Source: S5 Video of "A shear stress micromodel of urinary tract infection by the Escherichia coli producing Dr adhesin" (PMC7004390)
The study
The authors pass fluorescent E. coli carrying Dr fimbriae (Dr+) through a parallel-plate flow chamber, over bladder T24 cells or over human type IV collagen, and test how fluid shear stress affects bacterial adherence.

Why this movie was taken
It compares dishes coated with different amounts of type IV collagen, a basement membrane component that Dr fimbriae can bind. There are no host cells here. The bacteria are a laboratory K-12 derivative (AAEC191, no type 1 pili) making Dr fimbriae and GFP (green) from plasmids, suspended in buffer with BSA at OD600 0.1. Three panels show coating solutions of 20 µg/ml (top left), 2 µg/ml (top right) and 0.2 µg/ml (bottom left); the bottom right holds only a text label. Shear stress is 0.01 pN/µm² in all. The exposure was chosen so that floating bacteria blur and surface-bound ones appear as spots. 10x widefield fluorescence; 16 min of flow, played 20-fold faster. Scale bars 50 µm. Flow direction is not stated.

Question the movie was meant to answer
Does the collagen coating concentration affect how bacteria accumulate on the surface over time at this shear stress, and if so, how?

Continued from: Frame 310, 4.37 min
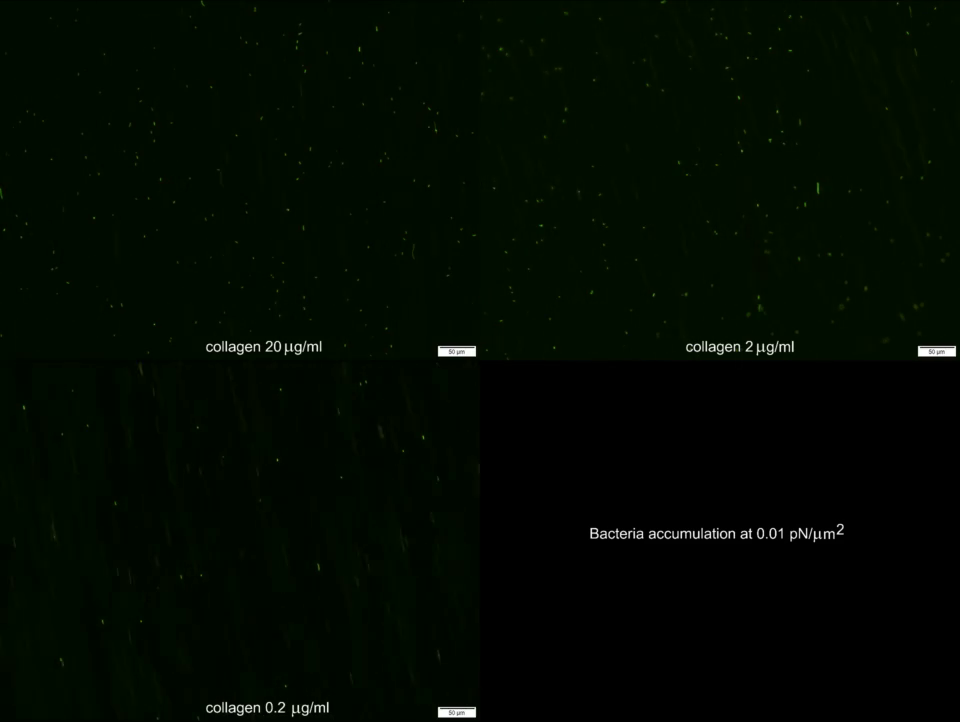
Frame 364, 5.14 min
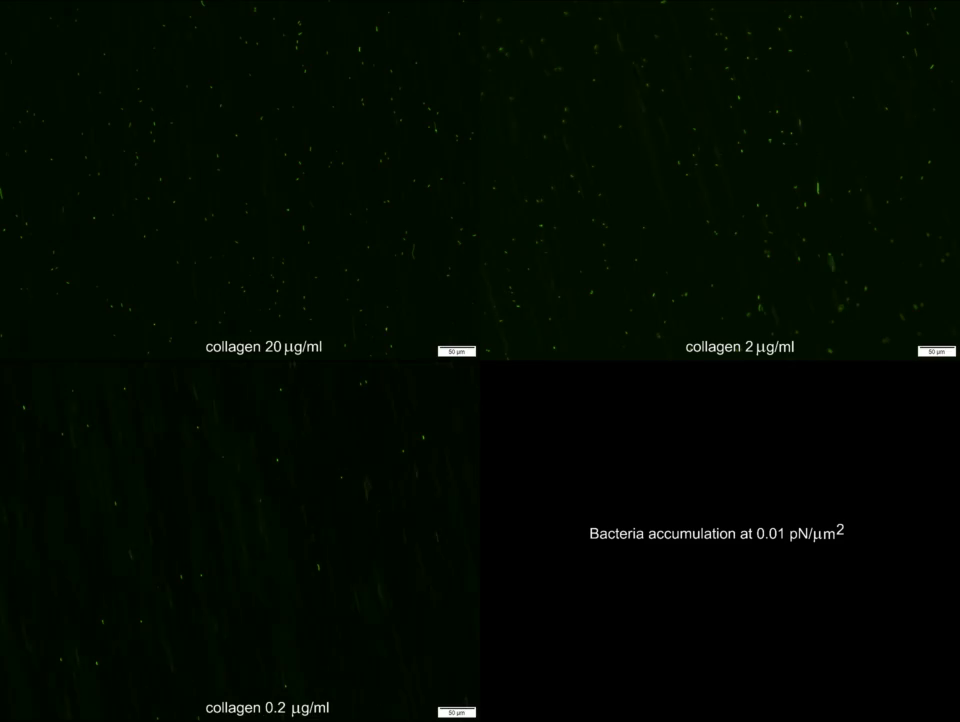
Capture keeps its earlier ranking, and the attached bacteria hold on every coating. On 0.2 µg/ml, two bacteria arrest in open areas over about 46 seconds and then stay through successive moments, matching the previous slow pace. No cell that had settled on this surface is lost, so even sparse collagen gives lasting attachment once a bond has formed, and arrivals there translate directly into gain.

The 20 and 2 µg/ml surfaces each add roughly 20 cells with little obvious loss, so delivery still appears to feed open collagen. The filament on 20 µg/ml that had slipped and resettled keeps its new position throughout, so its second attachment is firmer than the first. A larger, blurred body newly visible on 2 µg/ml is probably a clump or long cell drifting past, not an arrest.

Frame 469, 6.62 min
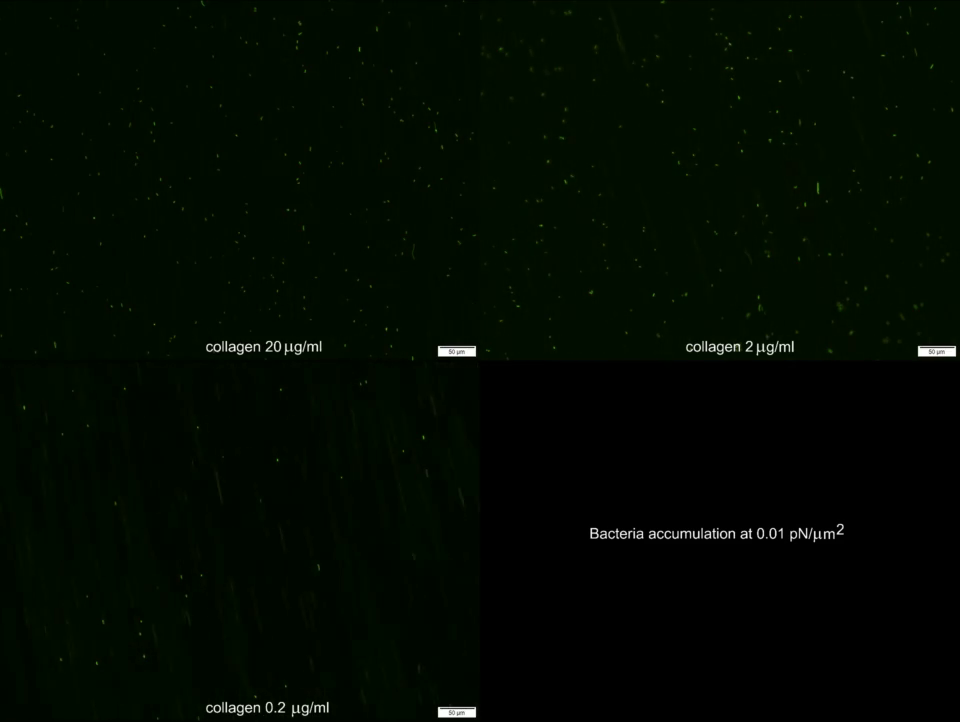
Collagen keeps arresting bacteria faster on the two denser coatings, and on 0.2 µg/ml the latest captures fall in one part of the field. There, four cells arrive over some 20 seconds, all inside an area about 130 µm across. One stops roughly 17 µm from an attached bacterium and holds for most of a minute, too far away to be its daughter. The sparse coating may be patchy, or attached cells may slow neighbours in the flow, but four arrivals could also cluster by chance. All the earlier cells there hold.

The 20 and 2 µg/ml surfaces each gain roughly 35 to 40 cells with little obvious loss, including the long cell on 2 µg/ml and the filament on 20 µg/ml. Attached bacteria still occupy well under 1% of either surface, so crowding should barely limit capture. The large blurred body on 2 µg/ml left within about 10 seconds, confirming it was only passing.

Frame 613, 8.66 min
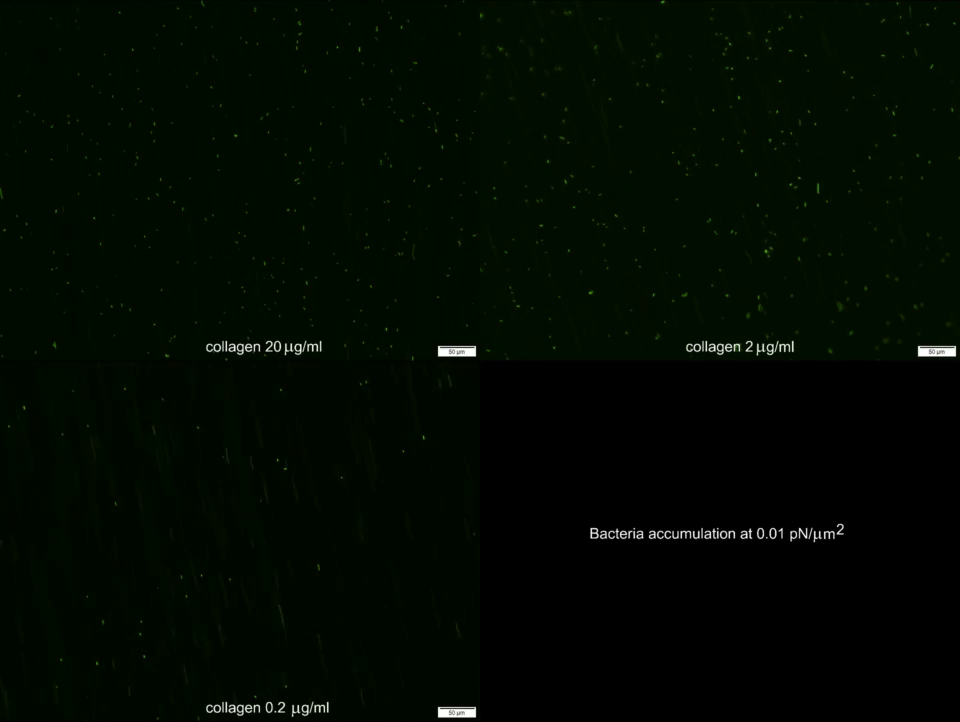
Bacteria keep arresting on collagen without visible slowing, and the denser coatings still capture about eight times faster. Over about 122 seconds, the 20 and 2 µg/ml surfaces each gain roughly 50 cells, mostly single bacteria landing among the others at random. A bright body, perhaps a small clump, also settles early on 2 µg/ml beside attached cells and holds. Delivery therefore probably still sets the pace there, with ample free ligand.

On 0.2 µg/ml, six cells arrive, four of them within the first 20 seconds, and all hold, while the earlier cells stay put. These arrivals are scattered across the surface, weakening the last note's suggestion of a favoured region. One does stop about 15 µm from an attached cell, but a single close arrival is weak evidence for a collagen patch or local slowing of flow. Many streaks continue past, although only the slowest cells are likely to be near enough to bind. Sparse ligand still seems to limit arrest more than retention.

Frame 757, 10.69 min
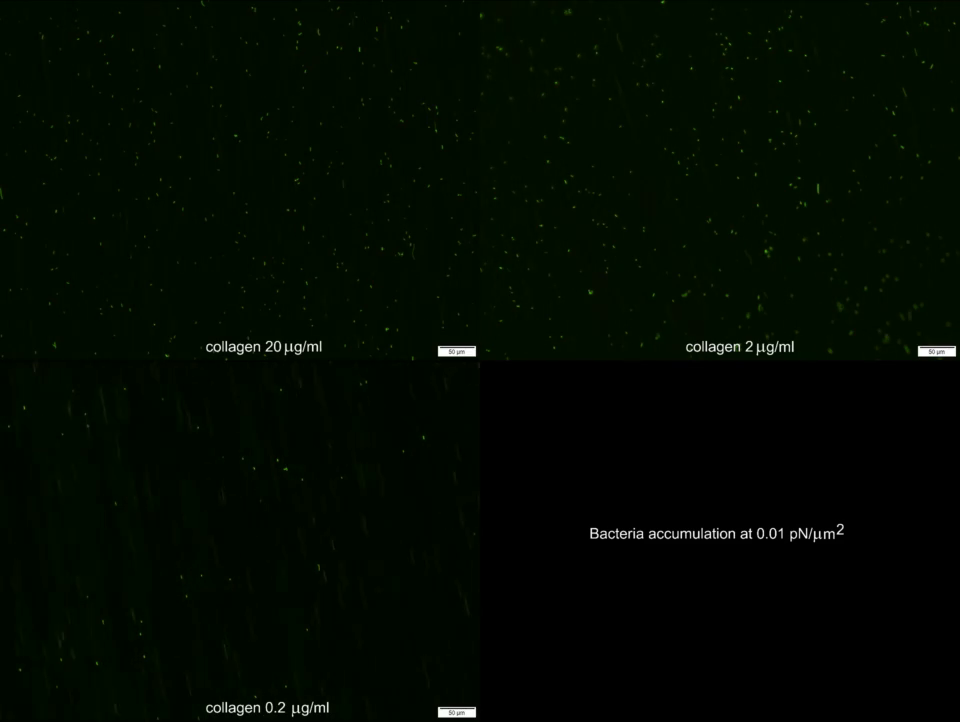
Arrest continues at much the same pace on all three coatings. On 0.2 µg/ml collagen, four bacteria stop during roughly the first 45 seconds of this 122-second interval and then hold. Two more come to rest in the last 10 seconds and are still in place at the end. The earlier cells all stay, so after ten minutes sparse coating still seems to limit initial capture more than retention.

One long-attached cell on this surface becomes brighter and broader early in the interval and stays so. A second bacterium has probably docked against it, or the cell has tilted; growth is unlikely over about two minutes in buffer. If it is docking, not every arrival need bind collagen directly.

The 20 and 2 µg/ml surfaces each gain roughly 50 cells, mostly singles in open gaps, while the long cell and small clump on 2 µg/ml hold. Neither surface is visibly saturating, and their similar gains still suggest that delivery sets the pace. Cells in one corner of the 2 µg/ml field are blurred by defocus, which makes its count less certain.

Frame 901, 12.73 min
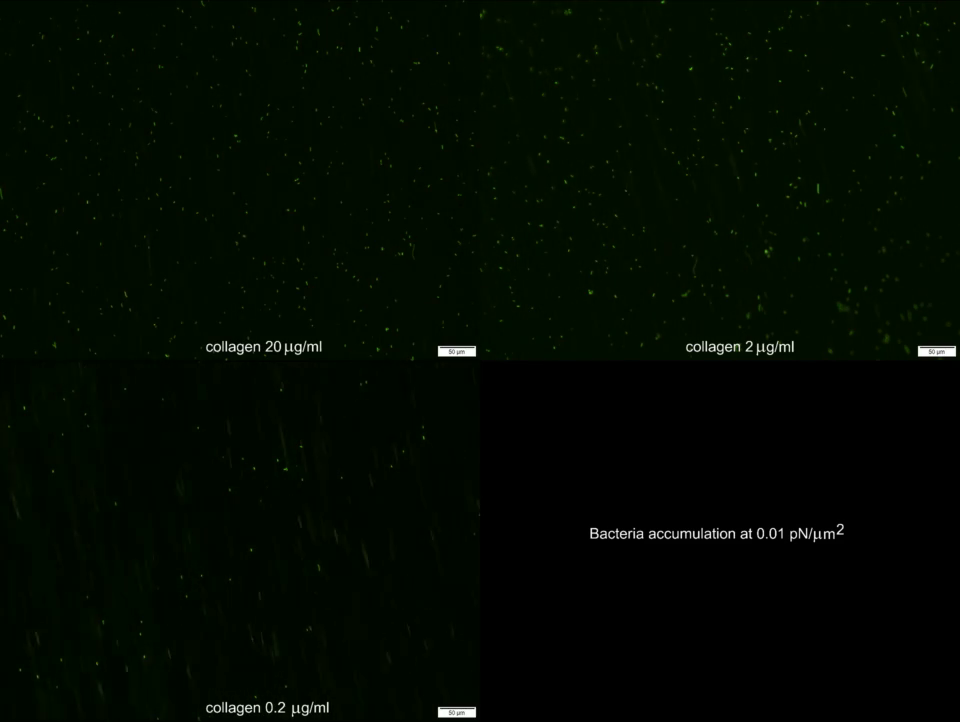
Collagen is still arresting bacteria on all three coatings at or slightly above the earlier pace, and attached cells rarely leave. On 0.2 µg/ml, about nine newcomers stop during this 122-second interval, six in the first 65 seconds and three in the last 15, most in gaps and a few within about 15 µm of a neighbour. The cell that broadened earlier remains broad, consistent with lasting docking or tilting.

The 20 and 2 µg/ml surfaces each gain roughly 60 cells, mostly singly in open gaps, with the long cell and small clump on 2 µg/ml still held. Just before the end, a curved filament about 20 µm long comes to rest on 2 µg/ml. Coverage remains sparse, so site crowding should not yet slow capture.

Many bacteria still streak past on 0.2 µg/ml, whereas few show on 20 µg/ml. Dense collagen upstream may be stripping cells from the near-wall layer, while sparse collagen lets that layer travel on. If so, local delivery is partly set by the coating itself, although differences in focus, image contrast or supply could also contribute.

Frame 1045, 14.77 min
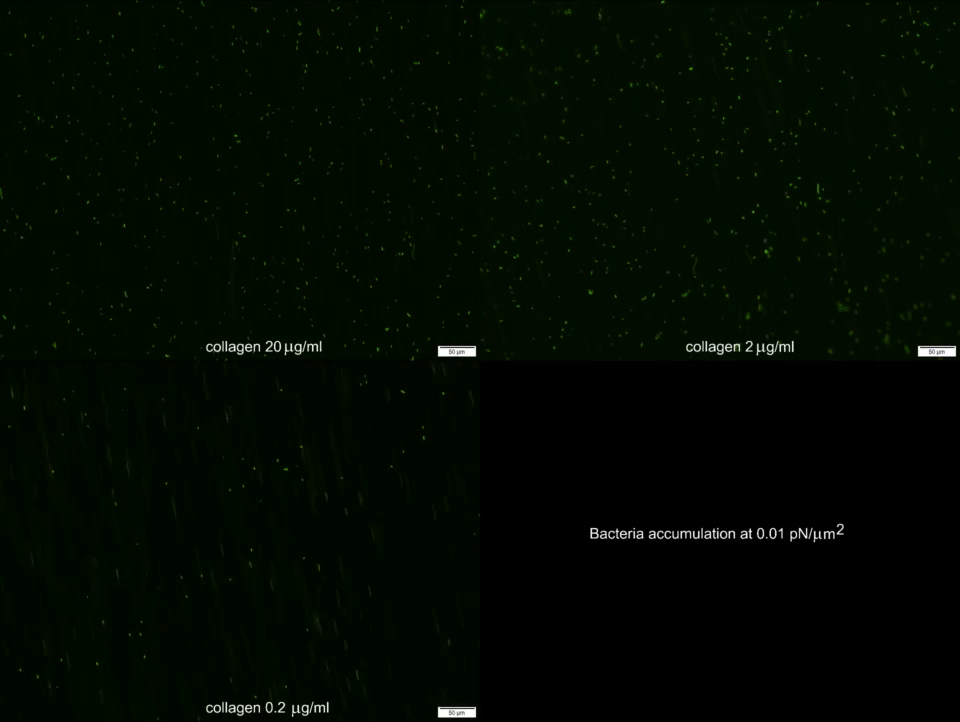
Collagen capture continues without a visible plateau, leaving about seven times more bacteria on the two denser coatings than on the sparsest. Over this 122-second interval, the 20 µg/ml surface gains roughly 60 cells and the 2 µg/ml surface some 45, with little loss. On 20 µg/ml, one cell leaves after holding for only about 20 seconds, which shows that some early attachments fail even on dense collagen. Attached cells still cover well under 1% of either surface, so delivery probably remains the limit. Defocus in one corner keeps the 2 µg/ml count uncertain.

On 0.2 µg/ml, about nine bacteria stop during the interval and hold. The earlier cells and the broadened one remain, while many others still stream past. Lasting attachment alongside rare arrest still points to too few reachable collagen sites.

Each denser surface also holds a faint, curved body some 20 µm long, probably a filamentous cell: the one that slipped and resettled on 20 µg/ml, and the recent arrival on 2 µg/ml. Staying curved under flow suggests anchoring at several points, although their own shape could also explain this.

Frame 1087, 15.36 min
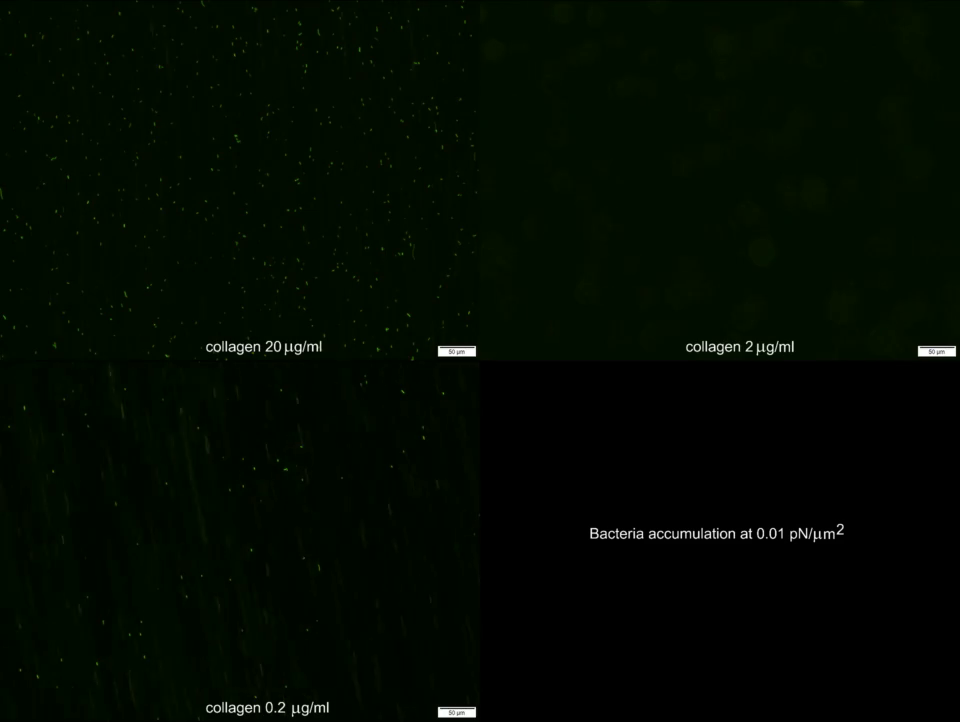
The bacteria on 2 µg/ml collagen have probably not been released, although their sharp spots vanish abruptly at about 15.0 min, within 2 seconds. The surface goes sharply out of focus all at once: broad, dim discs stay in place for the rest of the interval, some roughly where the brightest cells and the small clump had been held. Mass detachment would be expected to send cells downstream and leave no fixed discs. Capture and retention there cannot be read while the blur lasts.

On 20 µg/ml, nearly all attached bacteria hold over these 35 seconds and about 15 are added, which fits the earlier pace. The curved filament there remains in place.

On 0.2 µg/ml, the established cells, including the broadened one, stay put. One bacterium arrests early in the interval and holds. Another drifts in slowly, stops for about 7 seconds and then moves on downstream. This brief attachment, probably by one or a few bonds, shows that sparse collagen does not always keep what it catches. Such visible short holds are rare, so the coating still appears to limit arrest more than holding.

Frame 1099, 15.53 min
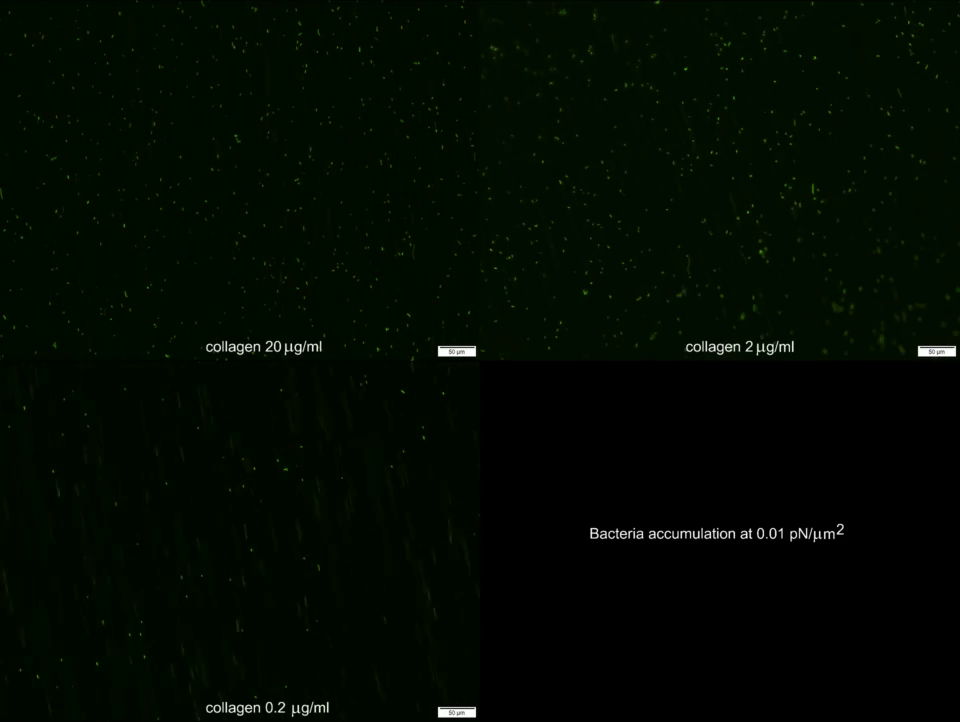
The bacteria on 2 µg/ml collagen stayed attached through the loss of focus. Once the surface is sharp again, within about 4 seconds, some 370 cells are already in place, including the small clump and a curved filament. The field itself has shifted by about 5 µm, but allowing for that, about 99% of the cells seen before the blur sit in the same arrangement. At the earlier pace of roughly 25 arrests per minute, that population could not have been rebuilt, so the blur hid the cells rather than marking their release. One corner remains too blurred to count well.

On 20 µg/ml, the attached cells keep their positions and about three more arrest. On 0.2 µg/ml, the established cells, including the broadened one, also hold while others stream past, with no new arrest in about 10 seconds. The two denser coatings therefore still carry broadly similar populations, far above the sparsest. With retention good on all three, this gap mainly reflects how often collagen arrests a passing cell.

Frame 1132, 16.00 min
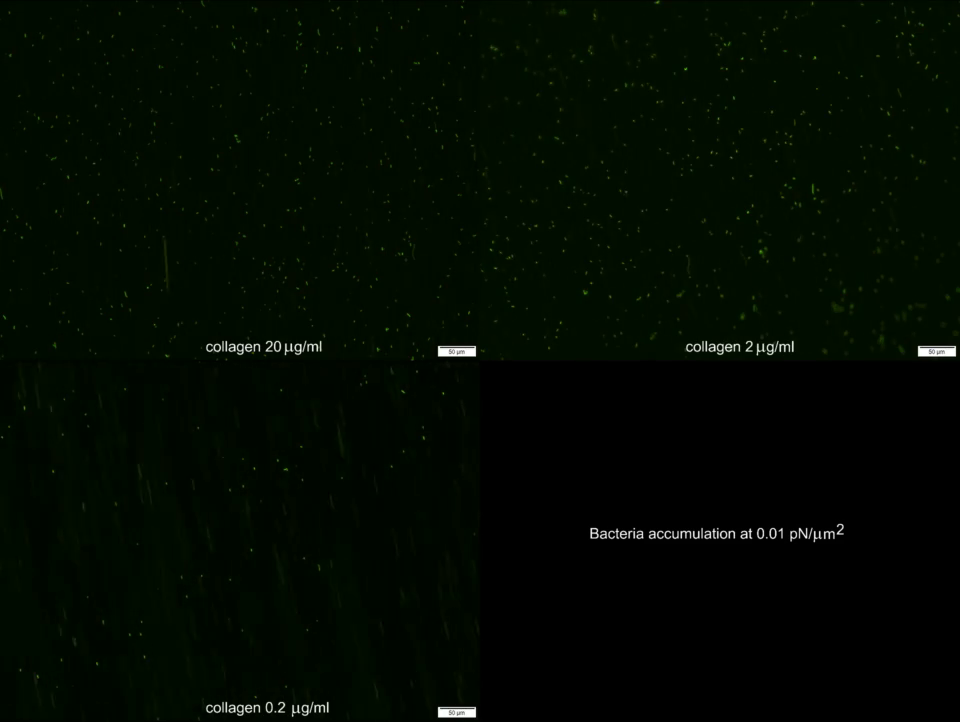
Over the last 28 seconds collagen is still catching bacteria while those already attached hold. About ten arrest on 20 µg/ml, and up to a similar number on 2 µg/ml, where the partly blurred field makes the count less sure. On 0.2 µg/ml, two bright cells stop, one near the edge of the field, and hold for the remaining seconds, while many others stream past. On 20 µg/ml, one bright body, probably a cell or small clump, crosses as a roughly 70 µm streak without stopping, so flow still delivers bacteria, though this one may be too high to bind.

After 16 minutes, the two denser coatings each carry a little over 400 bacteria and the sparsest about 60. Those totals correspond to average captures of roughly 25 per minute on each dense surface and nearly 4 per minute on the sparsest, and the late rates have not fallen. Collagen therefore probably controls how often a near-wall bacterium finds fimbrial binding sites, with little further benefit above 2 µg/ml, while holding is reliable on every coating at this weak drag.

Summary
Flow carries suspended E. coli over type IV collagen. A bacterium travelling close to the wall can arrest, probably when Dr fimbriae bond to collagen. At 0.00 min most cells are in transit and few are held. By 0.42 min new arrests are clear on 20 and 2 µg/ml but nearly absent on 0.2 µg/ml. By 1.87 min the denser coatings are gaining over 30 cells per minute, mostly singly, while the sparsest has gained only a few. The same ranking holds at 4.37 and 10.69 min, with nearly constant capture rates. Attached cells rarely leave any coating, including the sparsest, so the difference comes mainly from how often cells arrest. Exceptions are a filament on 20 µg/ml that slips about 25 µm at 3.0 min and re-arrests, and a cell on 0.2 µg/ml that stops for about 7 seconds near 15.0 min and moves on. Focus was lost on 2 µg/ml at 15.0–15.4 min, but about 99% of its cells were in place when it returned. By 16.00 min the denser surfaces each hold a little over 400 bacteria and the sparsest about 60. Coverage stays low. Arrivals scattered far from attached neighbours point to delivery by flow, not growth.

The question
Yes: coating concentration affects accumulation, but not proportionally. Bacteria build up almost linearly at about 25 per minute per field on 20 and 2 µg/ml and nearly 4 per minute on 0.2 µg/ml, about sevenfold slower, with no plateau in 16 min. The gap is visible at 1.87 min and widens at 4.37, 10.69 and 16.00 min. The low-density effect is clear; exact equality of the two denser coatings is not, because one corner of 2 µg/ml is blurred and each condition has one field. This movie has no fimbria-free or uncoated control, but the study's companion control movie does: fimbria-free bacteria on 20 µg/ml collagen leave no stationary cells, and Dr+ bacteria on passivated plastic do not accumulate. That supports specific capture here, if flow conditions were comparable. In the companion movie at 0.06 pN/µm², 0.2 µg/ml gains only about four cells, and 2 µg/ml gains fewer than 20 µg/ml, so the match between the denser coatings may hold only at weak flow.

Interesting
1. Many bacteria streak past at 16.00 min on 0.2 µg/ml, but few on 20 µg/ml. Dense collagen may strip the near-wall layer upstream. Confidence is low: streaks on 20 µg/ml already fade within about 10 seconds of the start, so focus, contrast or supply could explain it. Test: count captures and near-wall cells from inlet to outlet, with matched focus.

2. Around 3.01 min, two cells on 0.2 µg/ml creep at about 7–8 µm/s and slow without stopping; near 15.0 min another stops for about 7 seconds and leaves. They could be forming brief bonds, or the creepers could simply be travelling near the wall; confidence is moderate for the brief stop, low for the creepers. Test: track cells at high frame rate on collagen and BSA-only surfaces, with binding-deficient DraE mutants, looking for pauses.

3. Unusually long cells stay attached: one about 15 µm long holds on 2 µg/ml from about 0.95 min to the end, and a 20 µm filament on 20 µg/ml slips once at 3.0 min, then holds to the end. Many bonds along the body may offset extra drag, and may let a slipping cell be caught again. I am confident they persist, but unsure that length helps. Test: make filaments with cephalexin and compare detachment by length as shear rises.

